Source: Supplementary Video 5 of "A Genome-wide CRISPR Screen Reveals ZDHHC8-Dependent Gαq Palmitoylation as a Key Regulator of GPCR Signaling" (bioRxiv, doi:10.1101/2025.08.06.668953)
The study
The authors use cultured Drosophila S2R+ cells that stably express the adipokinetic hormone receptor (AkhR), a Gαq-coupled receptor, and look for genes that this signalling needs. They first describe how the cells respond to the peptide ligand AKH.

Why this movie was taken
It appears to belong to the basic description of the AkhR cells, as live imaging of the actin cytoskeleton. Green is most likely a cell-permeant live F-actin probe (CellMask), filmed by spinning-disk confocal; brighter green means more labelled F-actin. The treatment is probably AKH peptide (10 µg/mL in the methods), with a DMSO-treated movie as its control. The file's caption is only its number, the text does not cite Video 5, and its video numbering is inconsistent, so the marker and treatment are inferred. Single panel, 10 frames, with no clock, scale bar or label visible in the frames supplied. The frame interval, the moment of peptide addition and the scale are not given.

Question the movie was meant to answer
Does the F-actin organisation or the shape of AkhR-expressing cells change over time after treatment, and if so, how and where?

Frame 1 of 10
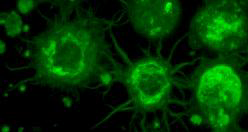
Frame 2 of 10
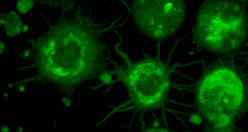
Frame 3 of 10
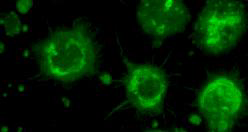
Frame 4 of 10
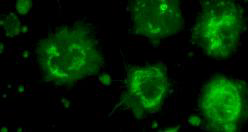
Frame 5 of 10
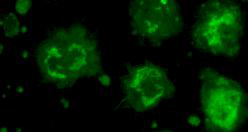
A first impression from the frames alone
Cells switch together from long thin processes to broad sheets, passing through a retracted state. Frames: the central cell has long radial processes in frames 1-2, only a few in frame 3, and a dim lobe by frame 4. The left cell makes the same change and ends with a wide scalloped margin. The right-hand cells lose their faint margins over the same frames despite different starting shapes. Knowledge: Rho-driven contraction and Rac/Arp2/3-driven lamellipodia can follow one another, and Gαq can reach Rho-family GEFs. Inference: a shared trigger may collapse the filopodial or retraction-fibre state and allow sheets to form. The shared timing is the unusual part, because spontaneous edge turnover should be unsynchronised. It is also opposite in sign to the spreading reported after long AKH exposure, so there may be an early contractile phase.

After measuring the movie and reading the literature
Fly cells pull in fingers, then form lobes
In one movie, two neighbouring fly cells given a hormone peptide lose their long thin extensions within the same few frames and then push out short rounded lobes, but they do not spread back out and end smaller.

What cannot be said comes first. This is one field with no recorded addition time. The DMSO F-actin movie shows two cells without a comparable crown of processes, and nothing available tests Gαq, Trio, Rho, Rac or myosin in this early step. The cause is inferred from labels and imperfect controls; the mechanism is untested.

What is seen: the central cell starts with a crown of long thin processes and the left cell with a fringe. These are the only two of five cells with countable processes, and both lose most of them by frame 3 and nearly all by frame 4; ring counts on the central cell run 15, 16, 7, 2, 1. The frame 2-3 drop in thin area is the largest in five of five cells at a low threshold and four of five at the next, but not at a high one that misses faint processes. All five outlines shrink over frames 1-3, but that begins a frame earlier than the claim implies and includes lost haze. Bleaching is only about 7% at the main step, and debris stays sharp. Lifting of cells may contribute.

The switch to broad sheets is narrower still. New area at frame 4 first looked field-wide. After aligning each cell for its own movement, it stands out in two of five, left (176 px against 0 one step earlier) and central (266 against 95); in the others it is mixed with whole-cell movement or is not the largest gain. The left lobes sit inside ground the cell already held. All five cells end smaller than they began, though the top cell rises briefly at frame 7.

The brightfield AKH movie shows early ruffles, but its footprint does not fall, a result against a general collapse, though thin processes are not resolvable there. DMSO movies show neither change.

Figure 1G is this field, labelled AKH peptide, and the text says the actin cytoskeleton 'collapses inward and cells lose their surface attachments' and describes ruffling. Figures 2A, 3 and 6B show later AKH effects only. Shared timing is expected when one ligand reaches every cell.

The nearest independent paper opened, PMC10568788, shows S2R+ cells contracting through Rho1 and myosin under Fog, with ruffles. A separate Rac phase is therefore not needed. What is left as new is small: process loss before lobes in two cells, and early shrinkage against 48-hour spreading. A timed movie with a matched vehicle field would settle it.

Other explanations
1. Fluid pulse or dilution on adding liquid. FOR: field-wide timing; a process of the central cell bends before vanishing. AGAINST: small debris stays; no such change with DMSO, though that field has few processes to lose. About 0.15.
2. Focus change or cells lifting. FOR: haze lost over frames 1-3; the margin loss starts at frame 1-2. AGAINST: debris and perinuclear actin stay sharp, processes thin over frames 3-5. Sole cause about 0.08; contributor about 0.4.
3. Bleaching with black-level clipping. AGAINST: 7% dimming while central thin area falls 71%. About 0.02.
4. Phototoxicity. AGAINST: DMSO cells dim by 20-30% and lose only about 6% area. About 0.05.
5. No separate protrusive phase: lobes are residue between retracted processes, contraction ruffles, or whole-cell shift. FOR: aligned gain stands out in only 2 of 5 cells, no net spreading, left margin inside its old ground. AGAINST: left 176 and central 266 px remain after alignment, above a 1 px shift. About 0.5 for the 'sheet' part.

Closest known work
Nearest: the source preprint 10.1101/2025.08.06.668953 (opened): same field, collapse and ruffling reported; left over are the order, the counts and the early shrinkage.
Nearest independent: PMC10568788 (opened): S2R+ cells given Fog contract perinuclear actomyosin via a GPCR, Rho1 and phosphorylated Sqh, with ruffles. Same: cell line, ligand-triggered contraction with ruffled edges. Differs: Fog/Mist rather than AKH/AkhR; passages read do not describe process loss followed by lobes. It shows contraction can come with ruffles without a separate Rac phase.
PMC9076686 (opened): Swip-1 and calcium reorganise actin in fly cells and Swip-1 widens S2R+ lamellipodia; no GPCR retraction.
PMC5641356 (abstract only): S1P/S1P3 rapid RhoA/ROCK neurite retraction; mammalian neurons, no lobe phase.
PMC3253119 (abstract only): Trio GEF domains on Rac1/RhoG and RhoA, HeLa.
PMC6125728 (Fog contractility assay): could not be opened.

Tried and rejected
Field-wide lobe onset: claimed from unaligned gains, withdrawn after per-cell alignment left 2 of 5 cells. 'Largest thin-area drop at frame 2-3 in all five cells': true at threshold 14, 4 of 5 at 25, not at 50. Bleaching and whole-field focus jump as sole causes: rejected from debris. Lasting re-spreading: not seen at thresholds 14-50; the top cell rises transiently. Brightfield footprint collapse: not seen, but the DMSO trace varies 5994-7974 px, so the measure is weak. Ring r=28 on the central cell mixes lobe edges with processes. The overlay drift correction was debris-based and did not follow individual cells. Literature: seven search calls, open collection titles and abstracts only; none found AKH-driven process loss followed by lobes in fly cells.

